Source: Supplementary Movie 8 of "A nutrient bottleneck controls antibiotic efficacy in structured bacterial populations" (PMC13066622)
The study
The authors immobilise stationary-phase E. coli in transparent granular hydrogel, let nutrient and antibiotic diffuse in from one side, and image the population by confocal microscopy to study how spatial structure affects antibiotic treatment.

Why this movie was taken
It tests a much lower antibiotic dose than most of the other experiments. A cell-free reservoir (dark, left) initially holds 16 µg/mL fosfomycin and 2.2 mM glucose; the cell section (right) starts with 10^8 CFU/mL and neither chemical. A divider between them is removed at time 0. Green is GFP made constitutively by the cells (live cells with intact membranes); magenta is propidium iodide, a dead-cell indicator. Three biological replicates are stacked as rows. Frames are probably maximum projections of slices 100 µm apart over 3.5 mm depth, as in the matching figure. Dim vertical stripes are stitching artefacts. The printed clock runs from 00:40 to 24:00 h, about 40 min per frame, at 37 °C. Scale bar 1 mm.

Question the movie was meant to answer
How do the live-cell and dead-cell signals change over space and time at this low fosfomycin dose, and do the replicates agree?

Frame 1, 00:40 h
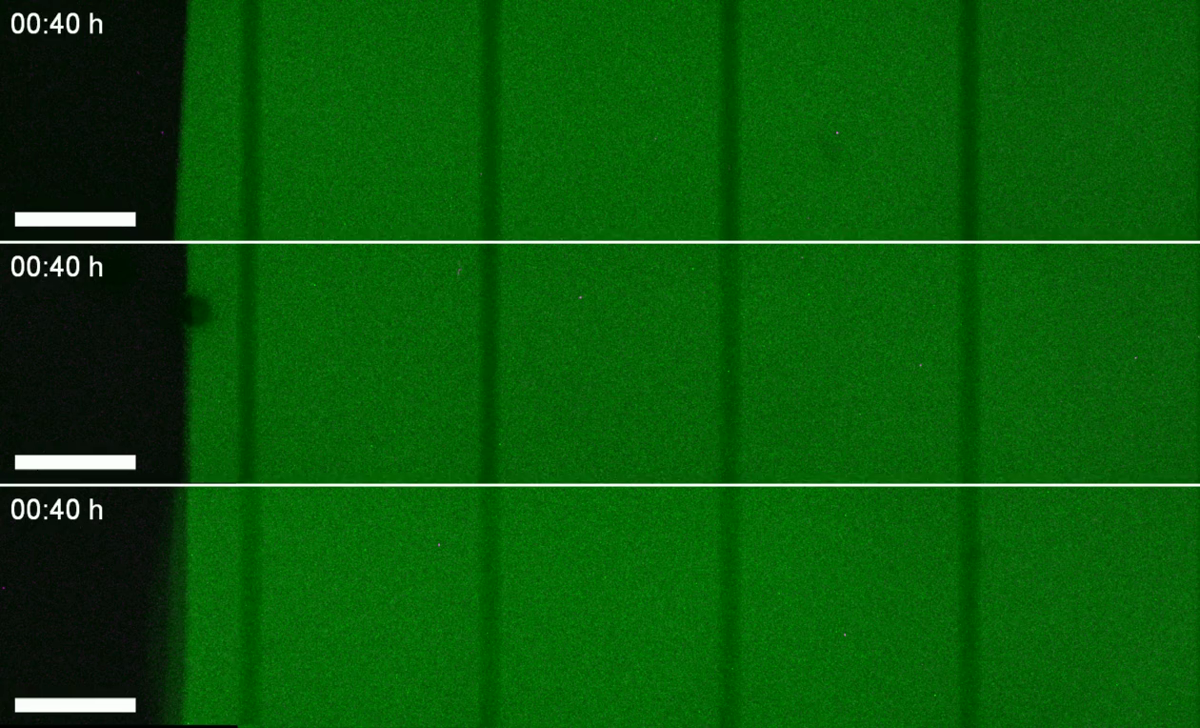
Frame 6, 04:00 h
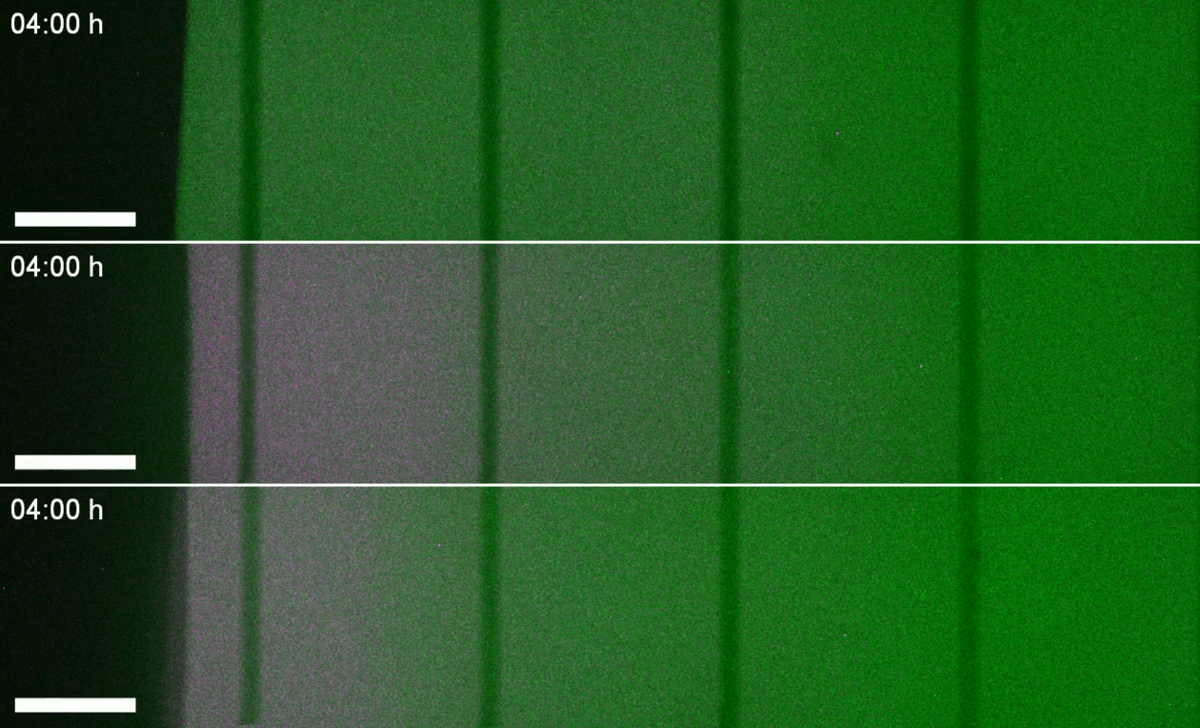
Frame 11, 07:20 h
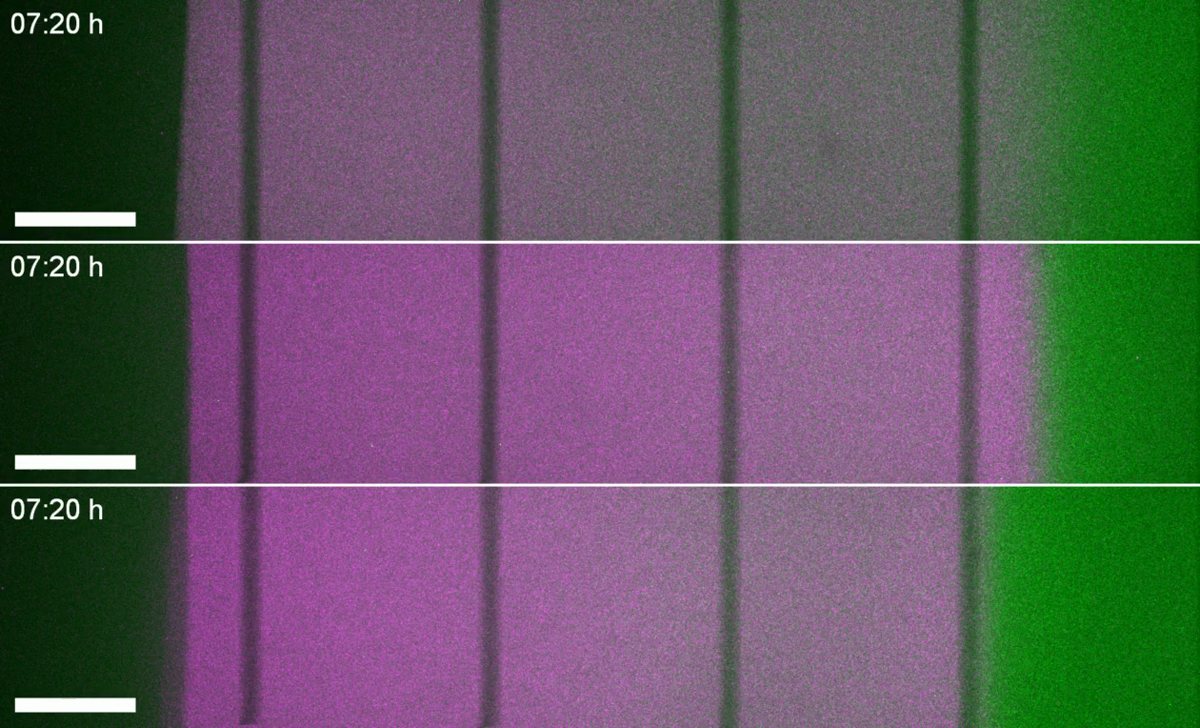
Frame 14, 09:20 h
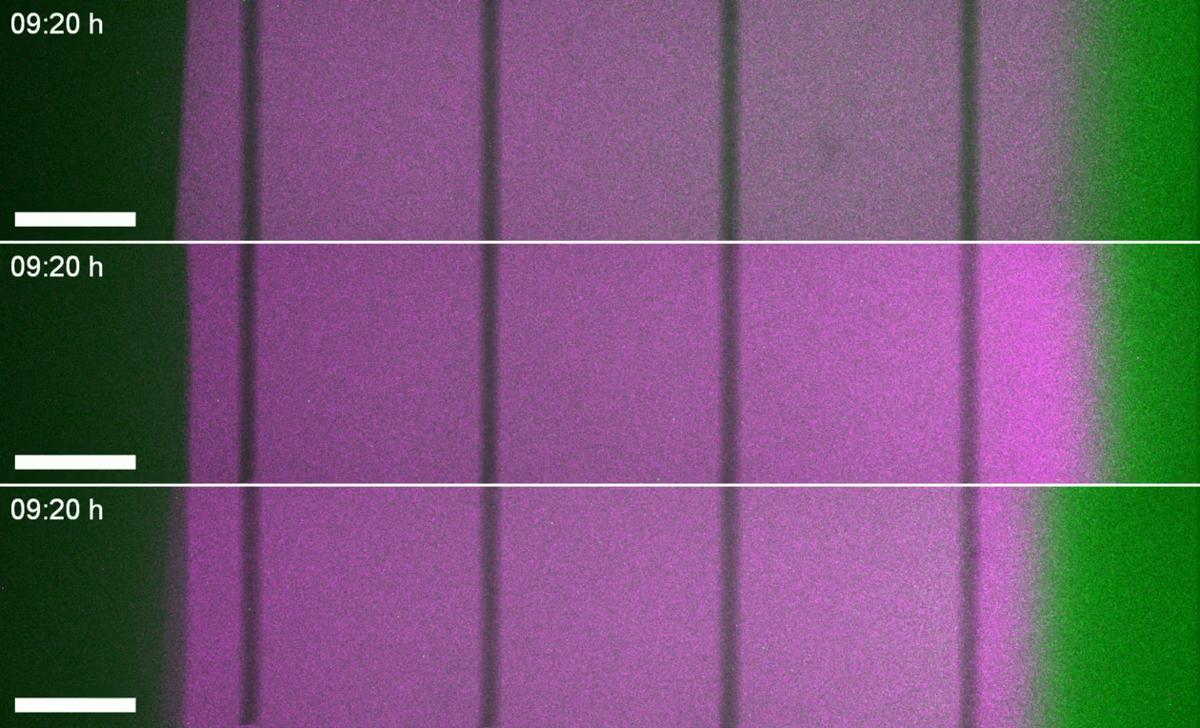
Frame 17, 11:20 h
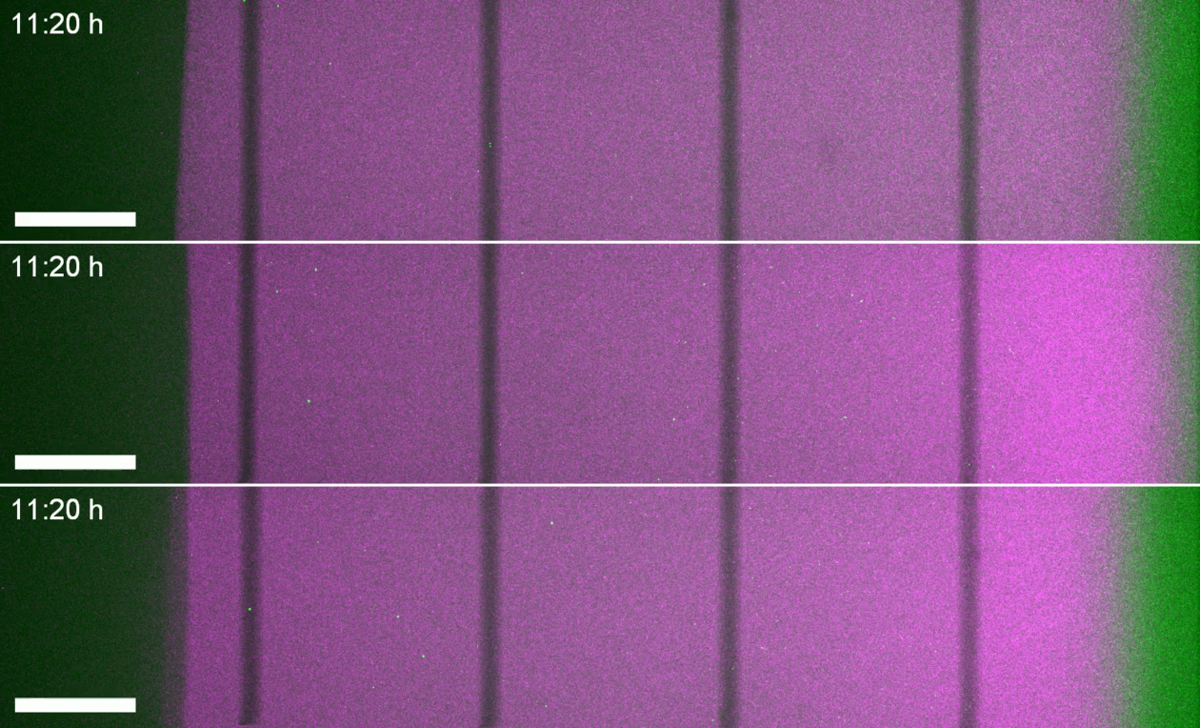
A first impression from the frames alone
Two separate propidium iodide fronts: a fast weak one, then a slower strong one. Seen: a weak, almost plateau-like propidium iodide rise crosses about 6–7 mm by 05:20 h with almost no GFP loss. A much stronger rise starts at the boundary only at about 03:20–04:00 h and moves inward separately; in replicate 3 its inner edge lies only about 2 mm deep at 04:40–05:20 h. The two fronts converge with depth, so that in replicate 2 cells beyond about 6.5 mm reach strong signal by 07:20–08:00 h with little time in the weak state. Inference: the weak front may mark glucose-driven waking (dye uptake by energised cells, or slight envelope leakage) and the strong front actual lysis. The shrinking delay could mean deeper cells meet drug already present when they wake. Lysis products acting on neighbours are a more speculative possibility.

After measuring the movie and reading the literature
Dead-cell dye rises in two separate steps
When bacteria in a gel meet glucose and a low dose of fosfomycin, the dead-cell dye near the boundary first rises weakly while the green live-cell signal stays level, and about one and a half to three hours later it rises strongly; the pause between is obvious in one of three replicates and its meaning is untested.

Stationary E. coli given glucose and fosfomycin from one side are expected to wake, grow briefly and lyse as a wave. The first reader saw two propidium iodide (PI) waves.

What is untested comes first: no available file resolves single cells, separates depth slices, plates cells or gives a glucose-only control under the same imaging. The cause of the weak step is therefore open.

The two-step rise is seen, unevenly. Within 2.1 mm of the boundary the PI rate dips between two peaks at 5 of 5 depths in replicates 1 and 2 and 2 of 5 in replicate 3; only replicate 1 nearly pauses. GFP changes by at most 2% at weak onset in all three. The weak front reaches 4.5-5.6 mm by 03:20 and follows diffusion after a lag of about 2 h. The dip falls at different frames in replicates 1 and 2 while deeper cells are still brightening, so it is not a camera, focus or display effect. Contrary to the first reader, the plateau is clearest in replicate 1, where the strong step is nearly simultaneous over 0-4 mm rather than a travelling front, and the 2 mm edge in replicate 3 is only the limit of its brightest zone.

It recurs in 2 of 5 other movies: S7 (clear in 1 of 3 replicates) and S9 (3 of 3 near the boundary). It is unclear in S2 and S4 and absent without glucose in S1. S2 and S4 used three slices near the glass, so dose and imaging mode cannot be separated.

On meaning, evidence conflicts. The glucose-only kymograph shows no early PI front, and 64 µg/mL reaches 6 mm 0.5-1.2 h before 16 µg/mL in 3 of 3. But near the boundary the order reverses in 3 of 3, and 2048 µg/mL is no earlier at 6 mm. In S9 at 1-1.4 mm GFP rises 17-31% after weak onset in 2 of 3 replicates, yet it peaks when PI is already above the plateau, so growth within the weak state is not shown. I lean to a subset of cells dying early, with weak staining of most cells nearly as likely. The moderate convergence beyond 6.5 mm goes with the paper's nutrient bottleneck.

The paper reports one front from one PI threshold and plots no PI kinetics at this dose. The nearest opened papers cover false-dead PI staining, variable single-cell uptake and much faster staged beta-lactam lysis.

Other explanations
1. Graded weak staining of most living cells (leaky envelope), later lysis; ~30%. For: smooth plateau, flat GFP. Against: nothing decisive; cannot be told from a subset here.
2. Glucose-driven waking or high membrane potential with no role for drug (first reader's main idea); ~15%. For: diffusive front after a lag; no monotone dose effect on onset; claim of PI entry into energised cells, cited in PMC6482146, whose own test found no such effect in its biofilms. Against: glucose-only kymograph blank early at 10x the glucose.
3. Depth mixing: a layer along the glass or oil dies first and the maximum projection adds it as a weak signal; ~10%. For: clear two steps only in whole-depth projections. Against: S4, imaged near the glass, is not ahead of S7 (3-4 mm at 2.3-2.7 h versus ~2.4-2.5 h in S7 rep 1). Not excluded.
4. PI supply or lysis products; ~5%. PI was in both halves. Extracellular DNA can take PI but should follow lysis. Effects on neighbours untested.
5. Display, focus or bleed-through artefact; <3%.

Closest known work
Nearest on this phenomenon: PMC13066622 (source, opened): same data, one death front; what is left as new is that PI rises in two steps before it.
PMC6482146 (opened): PI-positive yet largely viable E. coli biofilm, because extracellular nucleic acid stains. Same: PI signal in living populations. Differs: no antibiotic, no front.
PMC5007472 (opened): single-cell PI time courses under antibiotics in C. glutamicum, variable among cells. Differs: species, no spatial wave.
PMC8372035 (opened): beta-lactam lysis of E. coli in two phases, bulging then swelling, in seconds to minutes. Differs: far faster than 1-3 h, other drug.
Abstract only: PMC4822139, isogenic stationary E. coli resume growth at different times; PMC12578643, polymyxin B kills stationary cells only with a carbon source. Neither reports two PI fronts.

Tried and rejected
Pixel-texture test for a bright subset versus uniform stain: dominated by noise and compression, uninformative. One threshold of glucose or drug across the two doses: neither collapses (glucose 0.050-0.075 mM at 16 versus 0.002-0.011 mM at 64 µg/mL; drug 0.36-0.55 versus 0.06-0.31 µg/mL; fit at 64 up to rms 0.15 h). S9 depths of 1.8 mm and more in reps 2 and 3 withdrawn as evidence: PI passes the weak threshold there at 4.6-6.2 h, the same as the background drift seen at 4-7.5 mm, so their GFP rise of 32-37% is not counted. First script failed on a missing module.

